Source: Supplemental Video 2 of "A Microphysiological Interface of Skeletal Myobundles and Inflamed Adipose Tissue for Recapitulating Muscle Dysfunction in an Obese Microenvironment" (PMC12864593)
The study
The authors differentiate human iPSC-derived myoblasts in a collagen/Matrigel gel around two flexible PDMS pillars, forming a 3D engineered muscle tissue. Some tissues are then cultured for 2 days above adipocytes (healthy or TNF-α-treated), with or without M1 macrophages, sharing medium through a porous insert. The authors test muscle function and gene expression.

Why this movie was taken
The text cites Videos 1 and 2 together for the electrical stimulation assay on day 10. Square waves are applied at 1 Hz, 9 V peak-to-peak (about 1 V/mm), 20% duty cycle, while the top surface of a pillar is monitored by brightfield microscopy (4× objective in the methods, 12.5 frames per s at acquisition). There is a single greyscale panel, with no fluorescent marker, clock or scale bar in the frames shown. Unsure: which culture condition this is, whether stimulation is on throughout, whether playback is real time, and whether the large bright oval is pillar, cap or tissue.

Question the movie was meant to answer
Does anything in the field move during filming, and if so in what direction, how far and with what timing?

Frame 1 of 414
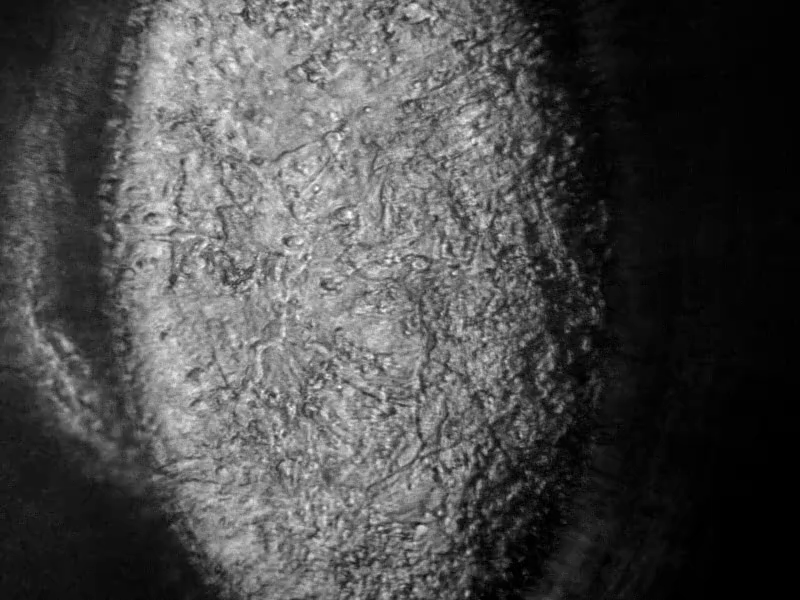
The system is a small engineered human muscle: iPSC-derived myoblasts, embedded in collagen/Matrigel, compact the gel around two flexible PDMS pillars and are meant to fuse into multinucleated myotubes spanning them. The pillars act as tendon-like anchors and springs, so cell traction keeps the tissue under tension and a contraction should pull a pillar toward its partner. In mature muscle, a field pulse depolarizes the myotube membrane, voltage sensors trigger calcium release from the sarcoplasmic reticulum, and myosin pulls on actin until calcium is pumped back. At 1 Hz, a responsive tissue should relax between twitches, so the assay tests this whole chain, including force transfer through the matrix. Inflammatory signals from adipocytes or macrophages could weaken it, but the culture condition here is unknown.

At this instant, the bright oval carries a rough surface with short, wavy fibre-like lines and small rounded features, without obvious common alignment. These may be cells and matrix over the pillar or cap, or texture of the polymer itself; brightfield cannot separate them, and no striations identify myotubes. A fainter, out-of-focus band curves along one flank and meets the oval's edge, possibly tissue wrapping the pillar. One frame cannot distinguish rest from contraction, so this serves only as the positional reference.

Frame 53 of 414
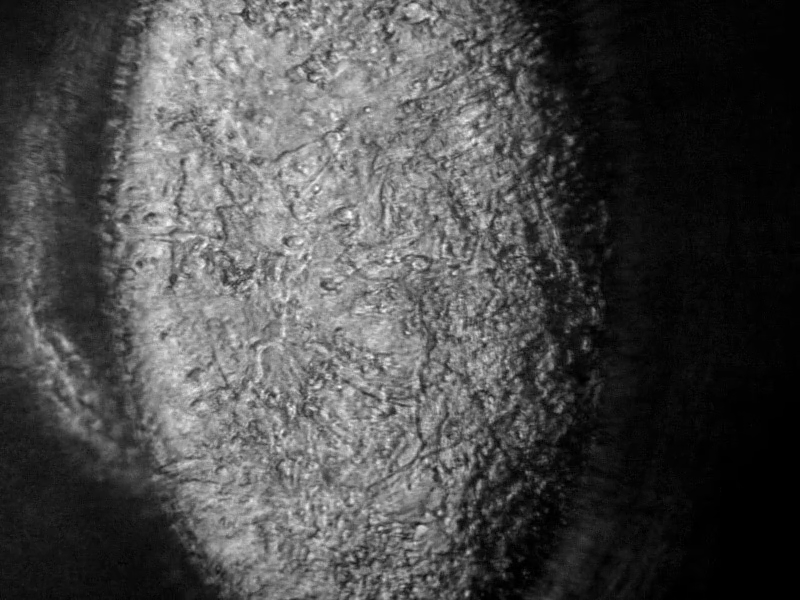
The pillar-tissue unit holds still over this interval, so no contraction strong enough to bend the pillar visibly is seen. The rounded features, wavy lines and oval margin keep their positions, and the out-of-focus band on the flank neither shortens nor slides. Steady tension from cell traction could still be present, balanced by the pillar's elastic recoil, because a constant load produces no movement.

The picture seems to refresh only about every five frames, so each acquired image may be shown several times. At 12.5 images per second the interval would then last somewhat under one second, less than one 1 Hz pulse period. That is too short to say whether the muscle responds: stimulation may not have started, or the next pulse may still be due. The stillness is so complete that a single held picture is also possible. It cannot identify the culture condition or show that the myotubes are weak.

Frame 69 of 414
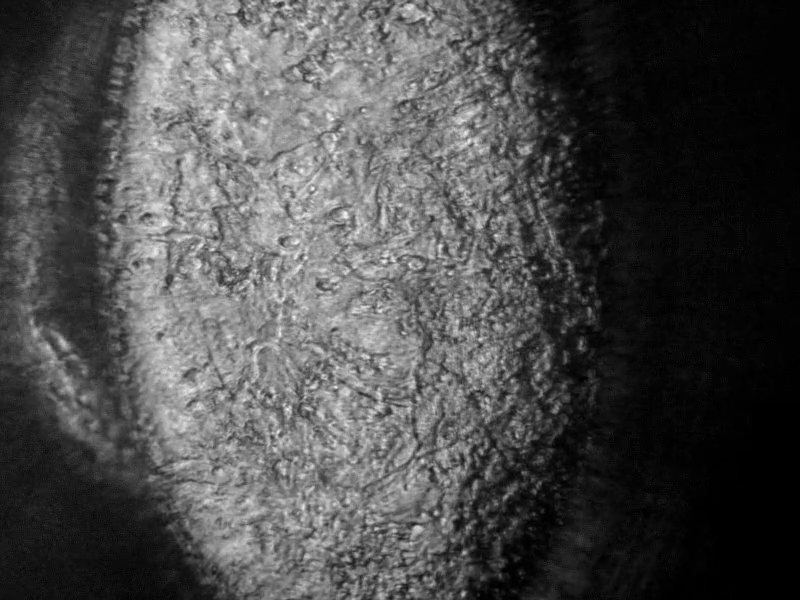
The pillar now appears to be pulled sideways, the first sign in this movie consistent with a muscle twitch. After holding position through frame 68, the oval's surface features and margin shift together by a little under one percent of its width, toward the flank with the out-of-focus band. The rounded features keep their spacing, so the unit moves as one piece, as expected if the PDMS bends beneath it rather than its surface cells shortening locally.

The step appears between two successive frames. If each acquired image is shown about five times, as the refresh of the picture suggests, it took up to 0.08 seconds at 12.5 images per second. That is far too fast for cell migration or slow gel compaction. Probably a pulse depolarized enough myotubes for calcium-triggered force to begin bending the pillar. Still, stimulation onset and the partner pillar's direction are unknown, and a stage jolt could also shift the whole unit. A larger stroke, elastic return and repetition near 1 Hz would favor contraction; none has been seen yet.

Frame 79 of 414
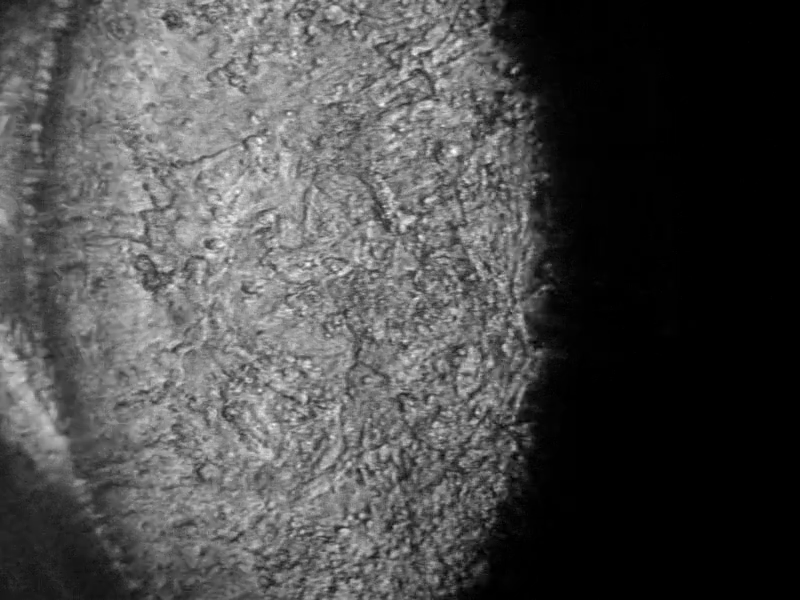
The pillar-tissue unit is now pulled much farther toward the flank band, by roughly 15% of the oval's width, with no elastic return yet. It moves in two nearly equal jumps, at frames 74 and 79, and holds still between them. The unit therefore seems to be sampled about once every five frames, and the small step noted earlier now looks like the start of this excursion. On that reading the whole rise so far takes about 0.16 seconds at 12.5 images per second, which fits the steep phase of a twitch as calcium-activated cross-bridges load the PDMS.

The surface features keep their spacing, and the flank band moves nearly as far as they do, though it is blurred at this offset. The trailing margin sharpens while rounded features near the leading side blur, as they could if a bending pillar tilts its top through the focal plane. A stage movement with refocusing could look similar. Contraction is plausible but unproven; recoil and a repeating rhythm near 1 Hz are the key tests.

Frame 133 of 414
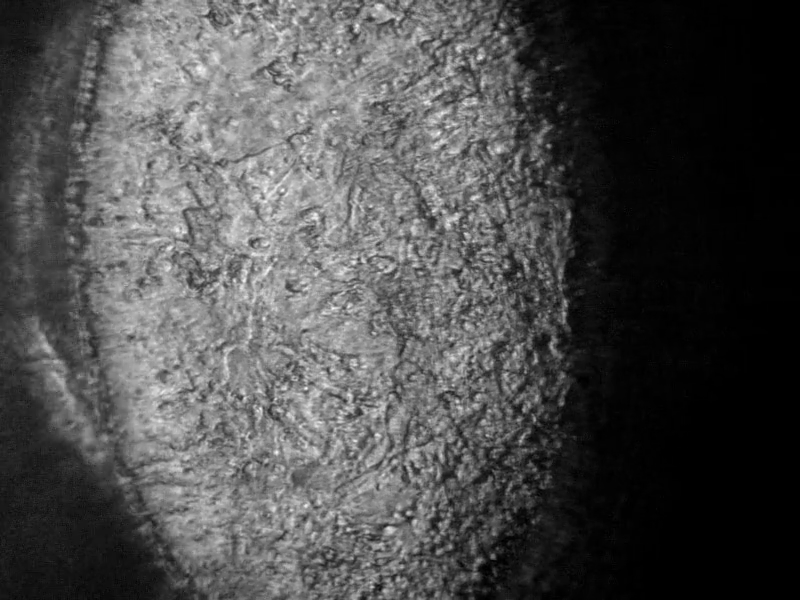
The pillar-tissue unit now recoils, giving the first evidence of an elastic return. It is first carried another 5% of the oval's width toward the flank band, to a peak of about 21% from rest at frames 90 to 94. It then swings back, quickly at first and then more slowly, recovering about three quarters of the excursion by frame 132. At frame 133 a small renewed pull toward the flank begins, before the return is complete. The surface features again move as one piece, and the focus change reverses: the flank margin sharpens while the opposite edge softens, as expected if a bent PDMS pillar straightens and untilts.

Relaxing myotubes would release the pillar in this way as calcium is pumped back into the sarcoplasmic reticulum and cross-bridges detach. With each acquired image shown about five times, the excursion lasts roughly one second at 12.5 images per second. It can therefore be one slow twitch per pulse near 1 Hz. One cycle is not a rhythm, and a manual stage shift with refocusing is not excluded.

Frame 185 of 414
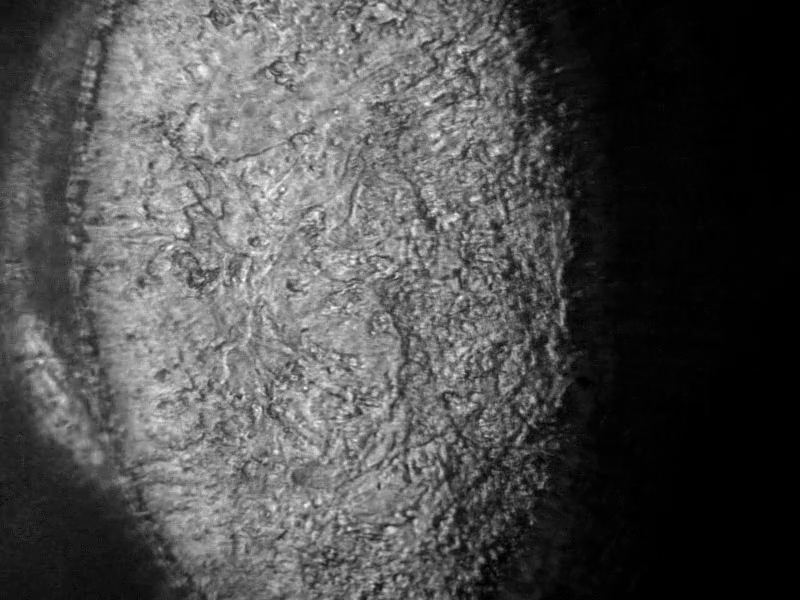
The pillar-tissue unit makes a second pull-and-recoil cycle, so the movement now repeats, a mark of contraction that was missing before. The surface again travels as one piece toward the flank band, with jumps at frames 138 and 143. It reaches roughly 12% of the oval's width beyond its frame 133 position at frames 143 to 151, then returns more gradually to where it was at frame 133. Fast force rise followed by slower unloading fits myotubes activating, then clearing calcium while the PDMS springs back.

The two steepest rises are about 65 frames apart. With each acquired image shown about five times, that is 13 or 14 images, or about 1.1 seconds at 12.5 images per second. A twitch for each 1 Hz pulse is therefore plausible, although two cycles cannot show locking to the pulses. This stroke is smaller than the first and starts before the first had fully relaxed. The flank band ends brighter and more sharply focused than at frame 133 although the surface is back in place, so some focus or tissue change remains unexplained.

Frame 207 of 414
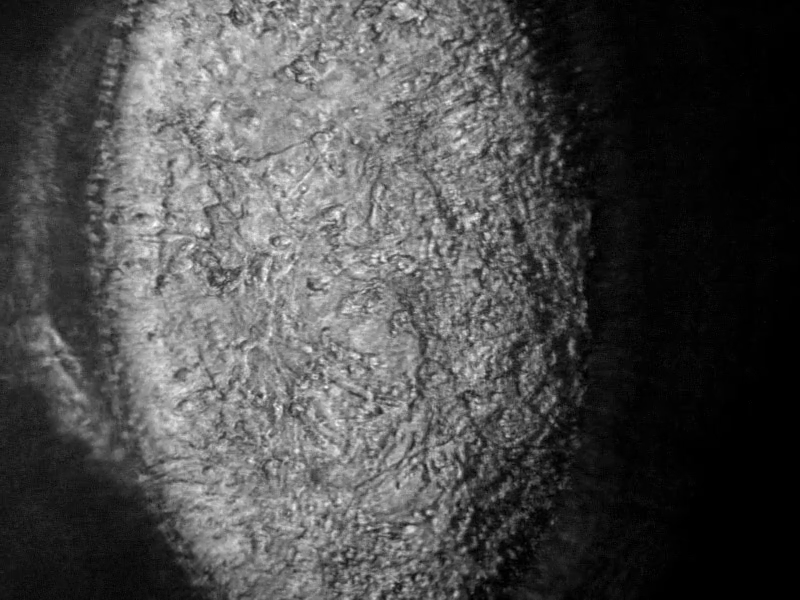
The pillar-tissue unit keeps unloading: it creeps a further 4% or so of the oval's width away from the flank band, which leaves it about 3% short of its position at the start. The surface moves as one piece in steps that shrink steadily, each about four fifths of the one before. That decay is what an elastic pillar damped by a viscoelastic collagen/Matrigel tissue would show as myotube tension fades.

The flank band moves the same way and by the same distance, so the band, the oval margin and the surface travel together. Tissue attached to a bending pillar would do this, but so would a shift of the whole field, and the band does not separate them here.

With each acquired image shown about five times, this interval covers only about a third of a second at 12.5 images per second, so no new 1 Hz twitch need fall within it, and no third pull has begun.

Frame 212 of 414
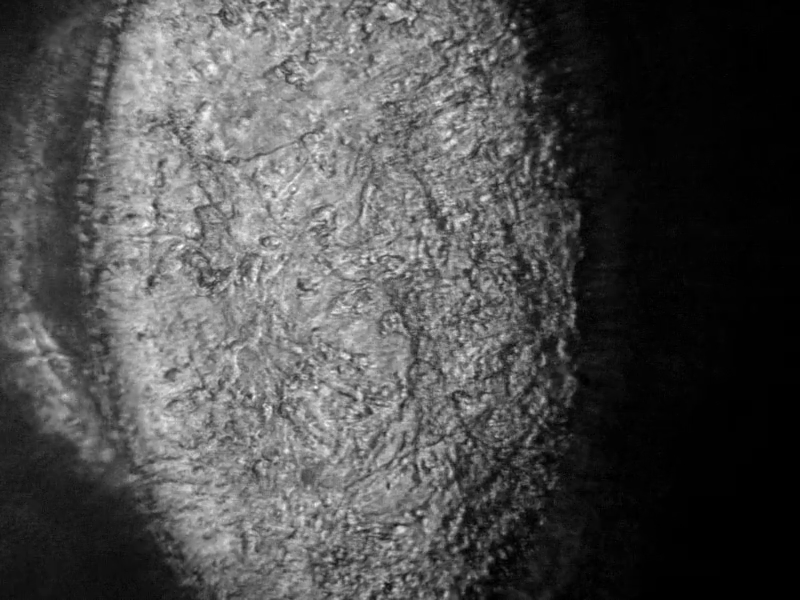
The pillar-tissue unit reverses and starts moving toward the flank band again, probably the opening of a third pull. Surface features and both oval margins travel together by about 2% of the oval's width in a single step at frame 212, up to 0.08 seconds if each image acquired at 12.5 per second is shown about five times. If myotubes drive this, they have begun loading the pillar again after the slow unloading, but a step this small doesn't show whether the full stroke will follow.

Earlier pulls began at frames 69 and 133, so the starts are 64 and then 79 frames apart. In acquired images that is about 13 and 16, or 1.0 to 1.3 seconds, near the stimulus period but not exact. Sampling once per image makes each start uncertain by about one image.

The flank band moves about as far as the surface and shows more detail. Band and pillar moving together fits attached tissue carried by a bending pillar, and equally well a shift of the whole tissue with a focus change.

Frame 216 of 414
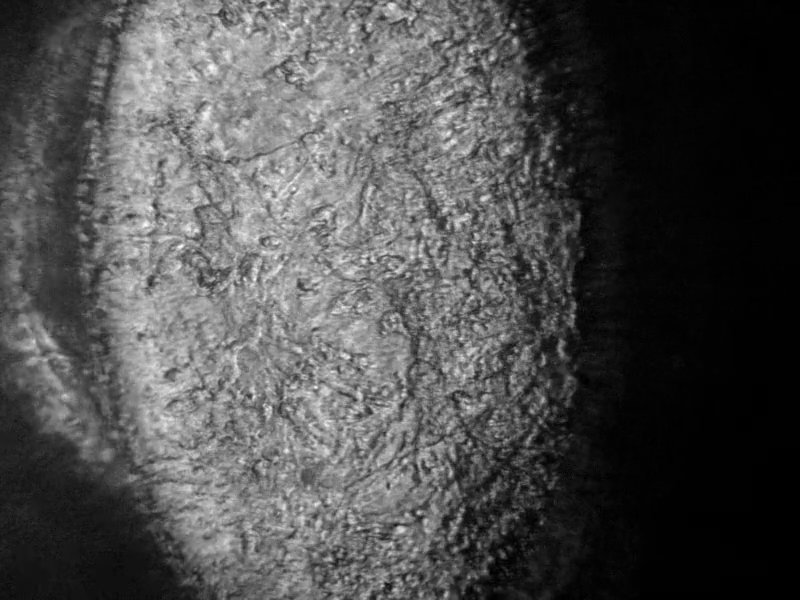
The pillar-tissue unit shows nothing new: the surface features, both oval margins and the flank band keep exactly the position and focus they had at frame 212. The fine detail is unchanged as well, so this is probably the same acquired image shown again rather than a muscle holding a steady load. The third pull has neither grown nor recoiled, but the muscle was not sampled in between.

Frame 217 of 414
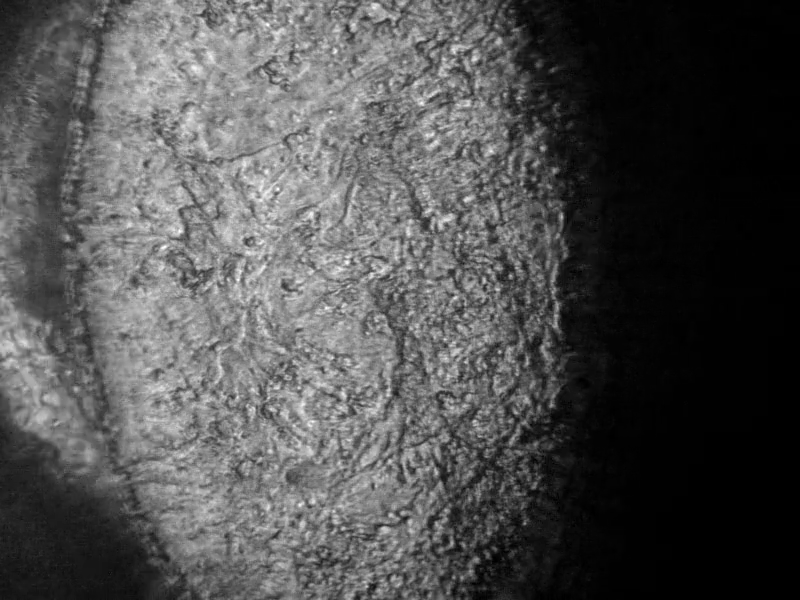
The pillar-tissue unit lurches toward the flank band: the surface features and both oval margins jump about 3% of the oval's width in a single frame, so the pull that opened at frame 212 continues. With the hold taken as one repeated image, the opening step and this jump are successive samples about 0.08 seconds apart. They catch the early and then the steep part of one smooth rise, as a twitch would show when many myotubes release calcium together.

This is a gentler rise than before; the first stroke advanced about 8% and the second up to 7% of the oval's width between images. The flank band travels about as far as the surface, and both it and the adjoining margin sharpen, revealing rounded, cell-like features in the band. In the first pull the leading side blurred instead, but that pull went much farther, so tilt could have carried it through a different focus. Whole-tissue displacement with refocusing still fits. Prompt recoil would favor a twitch.

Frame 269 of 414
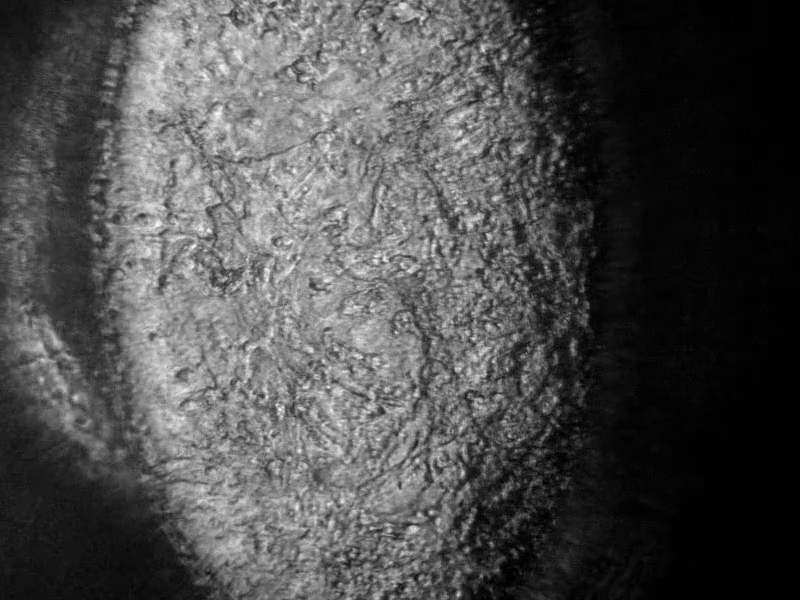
The pillar-tissue unit completes a third pull and recoil, lingering near its peak before letting go. The surface creeps about 2% of the oval's width closer to the flank band, peaks at frames 226 to 230, begins easing back at the next image and returns steadily to roughly its frame 207 position. The stroke is about 7% of the oval's width, well below the first two. If each acquired image is shown about five times, the unit stays close to its peak for about 0.3 seconds and is halfway back about 0.4 seconds after it, plausible for slow, immature human muscle.

The steepest rises of the last two strokes are about 74 frames apart, or 15 images, near 1.2 seconds at 12.5 images per second. That is close to, but a little longer than, the 1 Hz period. The flank band travels back with the surface, and its margin softens on return, whereas it sharpened in the first recoil. Matched motion with changing focus leaves whole-tissue displacement possible, but a repeated fast pull and slower release is what paced twitching would give.

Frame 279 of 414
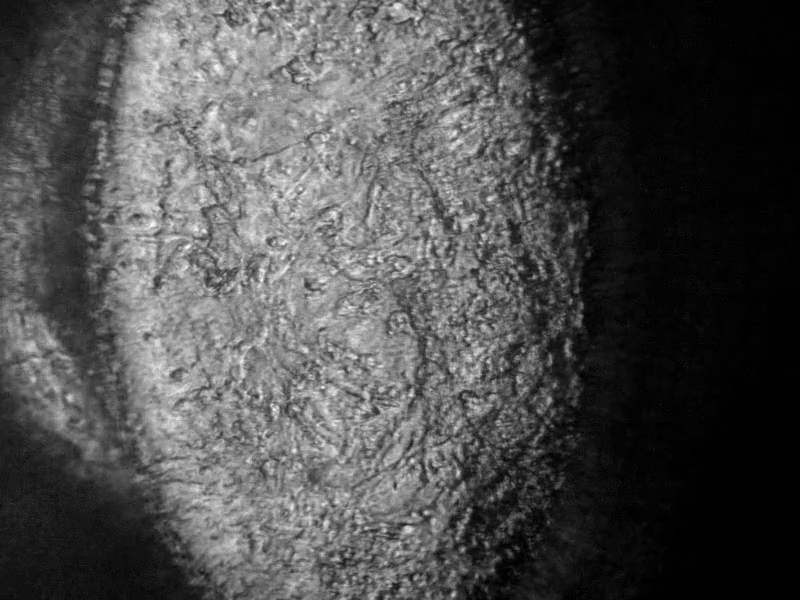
The pillar-tissue unit finishes its slow unloading, then starts moving toward the flank band again. The surface features and both oval margins drift back by under half a percent of the oval's width at frame 274, then move together by a little over 1% toward the band in one step at frame 279. This resembles the small steps that opened the first, second and third strokes, so it may open a fourth, though a full pull has yet to appear.

If myotubes are responsible, enough have probably begun generating force together to load the PDMS after a quiet phase. This start comes 67 frames after the last. With each acquired image shown about five times, that is 14 to 15 images, or about 1.1 to 1.2 seconds at 12.5 images per second, so the spacing is again close to that of 1 Hz pulses. The flank band shifts about as far as the surface and changes focus slightly, so whole-tissue or stage displacement remains possible.

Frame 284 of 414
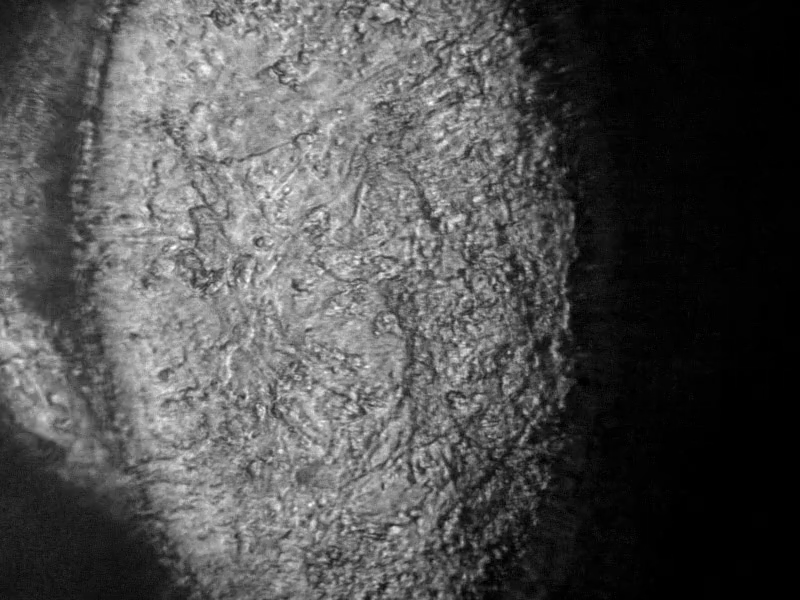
The pillar-tissue unit continues its pull toward the flank band, so the small step at frame 279 does lead into a fourth stroke. The picture repeats unchanged to frame 283, then the unit moves about 3% of the oval's width at frame 284. The third stroke began with the same sequence of step, hold and lurch, five frames apart. The hold is most simply one acquired image shown again, so the step and the lurch are neighbouring samples of one continuous rise. That fits myotubes building force over roughly 0.1 to 0.2 seconds at 12.5 images per second.

The trailing margin sharpens while surface detail on the leading side softens, as in the first stroke and as a tilting pillar would show. But the flank band moves about as far as the surface and its outer edge also sharpens, so displacement of the whole tissue with refocusing still fits. Peak size and recoil remain to be seen.

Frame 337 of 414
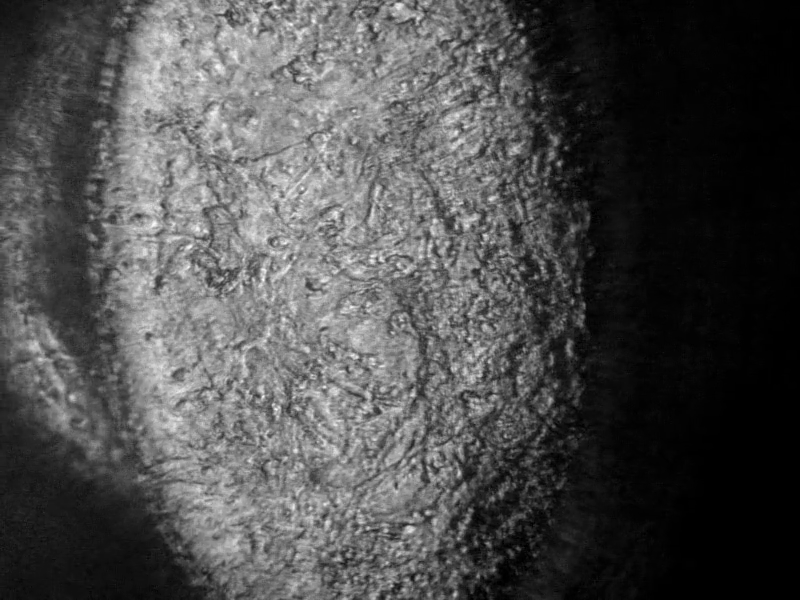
The pillar-tissue unit completes its fourth pull and unloads. It creeps about 2% of the oval's width closer to the flank band, peaks near frame 293, passes its frame 284 position by about frame 313, and ends some 3% beyond it, near where the stroke began. The quick pull and slower return fit fast calcium-triggered force in myotubes followed by slower relaxation against the PDMS. The stroke, about 6% of the oval's width in all, is slightly smaller than the third and far smaller than the first two. Weaker recruitment or fatigue could explain that, but so could early repositioning.

The steepest rises of the third and fourth strokes are 67 frames apart. With each acquired image shown about five times, cycles of 65 to 75 frames last roughly 1.1 to 1.2 seconds at 12.5 images per second, so pulse-driven twitching near 1 Hz is plausible. The band still travels about as far as the surface while focus changes, so whole-tissue displacement isn't excluded.

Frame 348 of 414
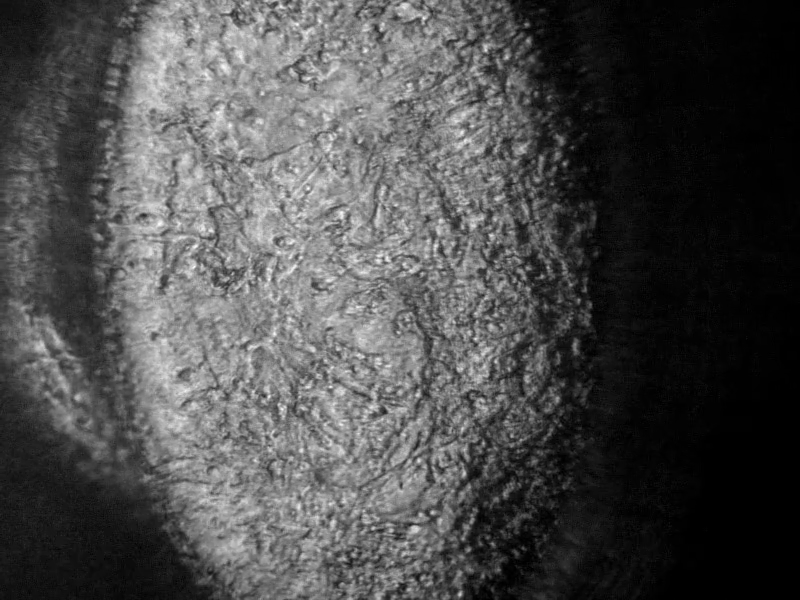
The pillar-tissue unit is still unloading: it drifts a little over 1% of the oval's width farther from the flank band, without a clear jump. The surface features and both oval margins keep their spacing as they travel. If myotubes drove the fourth pull, their remaining tension is probably fading while the PDMS recoils against a viscoelastic cell-matrix tissue, which would produce a slow tail like the one seen after the second pull.

No fifth stroke has begun by frame 348, although one is about due if the roughly 70-frame spacing holds. A prompt pull now would strengthen the case for a paced rhythm and, if acquired images are repeated, for twitches driven near 1 Hz. A long delay would favor irregular contraction or manual movement. The flank band moves about as far as the surface and its streaks become slightly crisper, so drift of the whole tissue with a focus change remains possible.

